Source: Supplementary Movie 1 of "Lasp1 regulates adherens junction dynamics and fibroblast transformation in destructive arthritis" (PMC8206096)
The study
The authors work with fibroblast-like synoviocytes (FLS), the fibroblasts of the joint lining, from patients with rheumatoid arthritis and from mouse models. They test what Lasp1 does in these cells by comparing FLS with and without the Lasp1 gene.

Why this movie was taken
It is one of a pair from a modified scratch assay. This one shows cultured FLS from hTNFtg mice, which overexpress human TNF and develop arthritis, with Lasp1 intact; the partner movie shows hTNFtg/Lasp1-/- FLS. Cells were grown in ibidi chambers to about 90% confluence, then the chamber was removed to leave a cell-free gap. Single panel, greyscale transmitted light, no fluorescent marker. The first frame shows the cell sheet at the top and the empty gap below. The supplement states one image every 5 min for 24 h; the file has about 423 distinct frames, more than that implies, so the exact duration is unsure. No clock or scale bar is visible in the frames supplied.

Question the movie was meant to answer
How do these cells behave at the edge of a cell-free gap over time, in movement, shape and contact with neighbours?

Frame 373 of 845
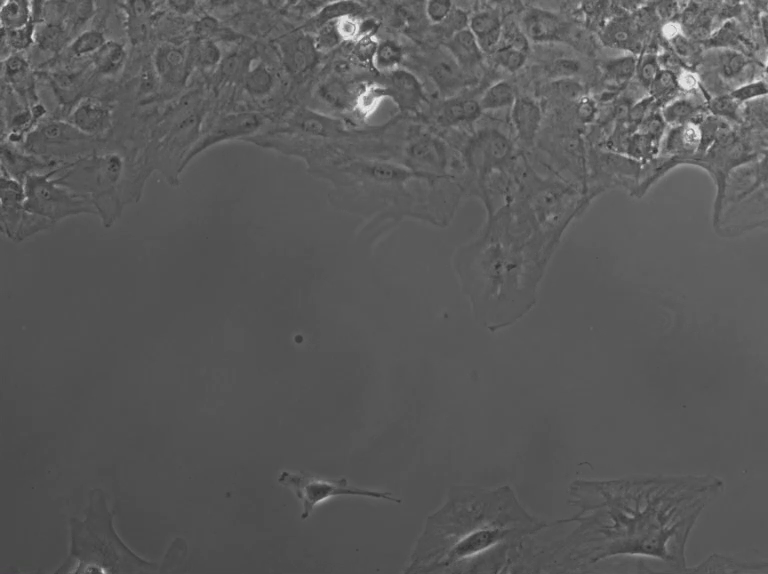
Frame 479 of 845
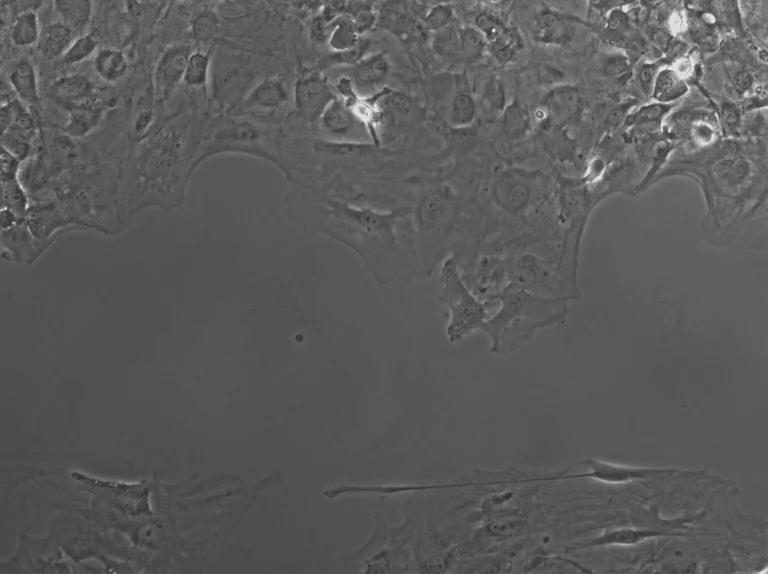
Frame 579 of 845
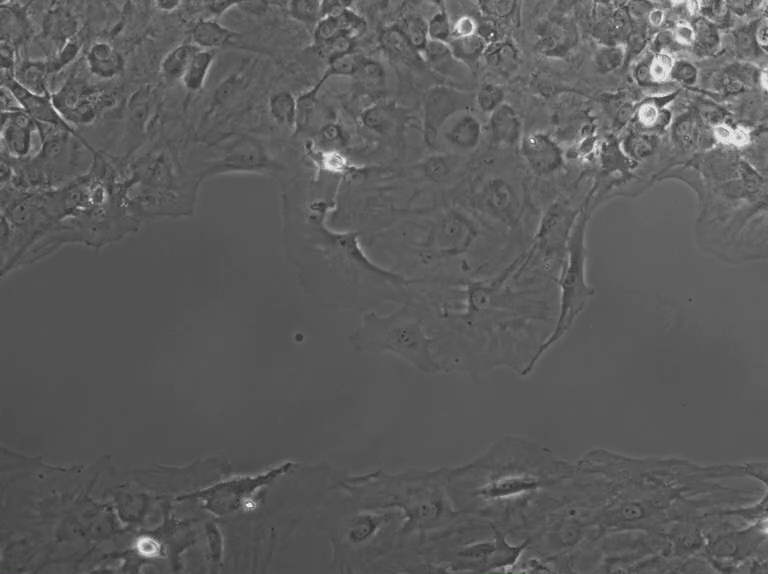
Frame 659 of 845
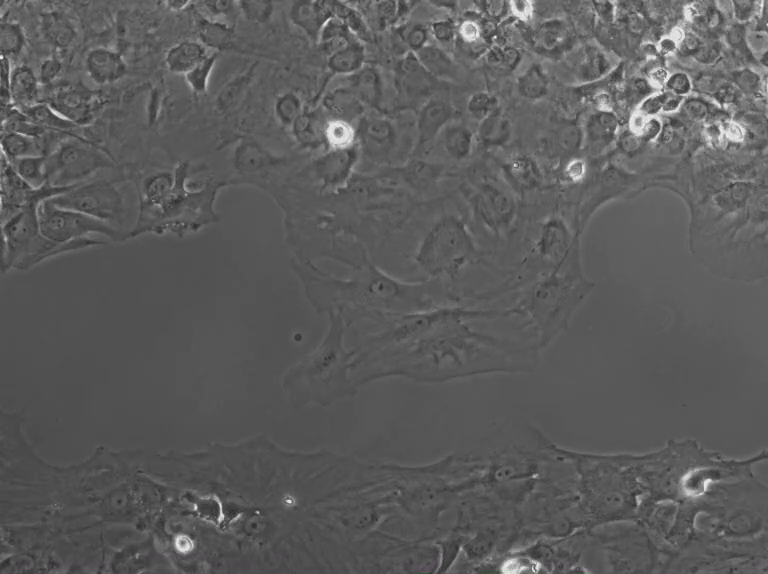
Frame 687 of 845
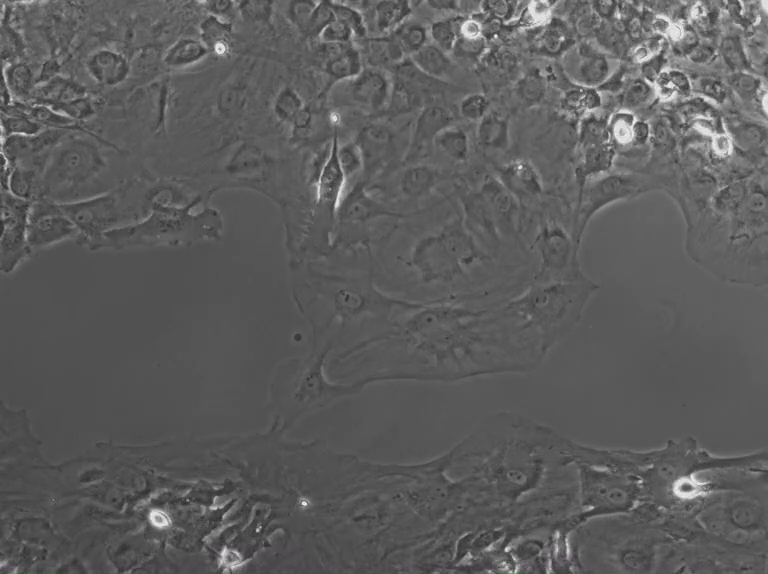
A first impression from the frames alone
A detached cell foot keeps moving after separation from its cell. Seen: after an earlier trailing tip snapped and shrank, the same cell grew another very long process with a spread foot. The foot separated, moved opposite to the body, reshaped for many images and ended as a bright bead. Established: nucleus-free cytoplasmic fragments of some motile cells can crawl. Inference: this foot may be such a fragment, with its own polarity arising before separation. Its lack of a nucleus is not shown, and elastic recoil or towing by neighbours could explain part of the motion.

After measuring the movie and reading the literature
Crawling joint cell loses its opposing foot
In one arthritic joint-lining cell, a second foot that had been advancing against the cell body broke away, probably without a nucleus, then shifted onto a neighbouring cell after touching it and kept changing shape for about 28 images (roughly two hours) before rounding up.

Limits first. This is one cell in one movie. No label shows whether the piece has a nucleus, and in the only two images when it was separate and clear of its left neighbour it did not move. Independent crawling is therefore not established.

What is seen is nonetheless clear. A lone synoviocyte ahead of the lower sheet loses two pieces of itself. The first is an ordinary trailing tail: severed by frame 413, a bright bead by 419, then displaced about 55 px and gone. It behaves as a passive remnant would.

The same cell next extends a process to the left with a ruffling foot. Between frames 435 and 475 the foot advances at about -3.8 px per image while the body travels the other way at about +5.7. The foot was not simply left behind; opposed movement predates the break. The link is 1-3 px wide over most of its length, against 6-10 px for the dark body, which continues rightwards uninterrupted. Cytoplasm collects in the process from 473 and the thread disappears between 485 and 487. That the piece lacks a nucleus is a strong inference only.

At 487-489 its core stays still, and its right end even shifts slightly right. At 491 a protrusion of the left-hand neighbour touches its foot. Over the next six images the core moves about 90 px left: the front gains some 30 px and the rear lets go in steps. The neighbour's tip had been advancing right, so withdrawal of that edge is an unlikely cause, but capture by flow on its surface, or contraction towards the new attachment, fits at least as well as crawling. The piece nearly rounds at 503, re-elongates to about 90 px by 521 and becomes a bead at 545-549; from 507 its arms overlap the neighbour's, so this part is less certain. The bead persists until about frame 719.

The observation is confirmed. Opposed polarity before separation is supported, and simple recoil alone does not explain the later reshaping. Cause and mechanism are untested. The contrast with the passive tail is one against one, confounded by size and contact.

It did not recur in sampled frames of the Lasp1-/- movie; the LifeAct movie cannot test it. The source paper's Fig. 3, keyword-read text and movie descriptions do not mention it. The nearest known result is the blebbisome, a motile nucleus-free piece released by fibroblasts when a tether severs; crawling-driven cytofission and an enucleate leader-cell patch are related. What remains new is one synoviocyte whose lost part was already an advancing foot.

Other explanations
1. Passive elastic recoil. For: stepwise rear collapse in 493-503; shrinking dark area. Against: no shortening in 487-493, later re-elongation, and the passive tail beaded within 3 images. About 10% as full explanation; likely a component.
2. Towing or surface-flow capture by the neighbour. For: no shift before contact, fast shift from 491, arms later merged with the neighbour, bead rides on it. Against: the neighbour's tip was advancing right before contact; its surface flow was not measured. About 45% as main driver after 491.
3. Small nucleated cell or unequal division. For: bead size cannot exclude a compact nucleus; at 495-503 the core shows a ring with a bright centre, which could be halo optics or contents. Against: no mitotic rounding, one dark body throughout, 1-3 px thread, swelling arises in the process. About 10%.
4. Persisting thin connection. For: the piece's right end lay on the right-hand sheet until about 493, so a strand below resolution there is not excluded. Against: no link to the parent visible from 487. About 7%.
5. Blebbisome. For: release by retraction and a severed tether. Against: continuous blebbing not resolved; started elongated with a foot. About 20%, overlapping the main reading.
6. Drift, splicing or compression artefact. Excluded: stable speck, event in consecutive images.

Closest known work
Nearest, PMC11906356 (passages opened): blebbisomes. Same: human and mouse embryonic fibroblasts among the sources; part of the cell stays attached in a retraction, linked by a nanotube that severs; the nucleus-free product (about 10 um) moves independently. Different, and all that is left as new: the released part here was already an advancing foot opposed to the body, stayed elongated without resolved blebbing, shifted after touching a neighbour, and came from an arthritic mouse synoviocyte (1 event).
PMC10723291 (passages opened): a C. elegans leader cell fragments after loss of Rac-pathway function, and the enucleate patch can lead a gonad branch. Same: a migrating cell splits and the nucleus-free piece stays functional. Different: mutant, in vivo, non-protrusive cell.
PMC2645504 (passages opened): model of crawling-driven cytofission, citing multiple leading edges that tear large multinucleate cells and moving keratocyte fragments. Same mechanism class; different cells.
PMC11473597 (abstract only): migrasomes on retraction fibres; different structure.
PMC7500557 (abstract only): nucleus may be dispensable for polarization and 1D/2D migration.
Searches covered open-access titles and abstracts only; no synoviocyte fragment came up.

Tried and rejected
Independent crawling before contact: looked for and not found (2 images, core still). Darkness trace of the process strayed onto the neighbouring sheet beyond about x=500 in some frames, so only its free-gap part is used. Automatic foot-tip positions jumped by up to about 20 px; direction kept because the kymograph agrees. Fragment dark area after 507 rejected as evidence of growth (includes the neighbour). Bead volume rejected as proof of no nucleus. Bead tracking after about 719 jumped to other bright cells. Reference rounded cells at 217, 747 and 789 were not centred on a cell and were dropped, leaving one reference cell. A Lasp1 effect was rejected: one event.

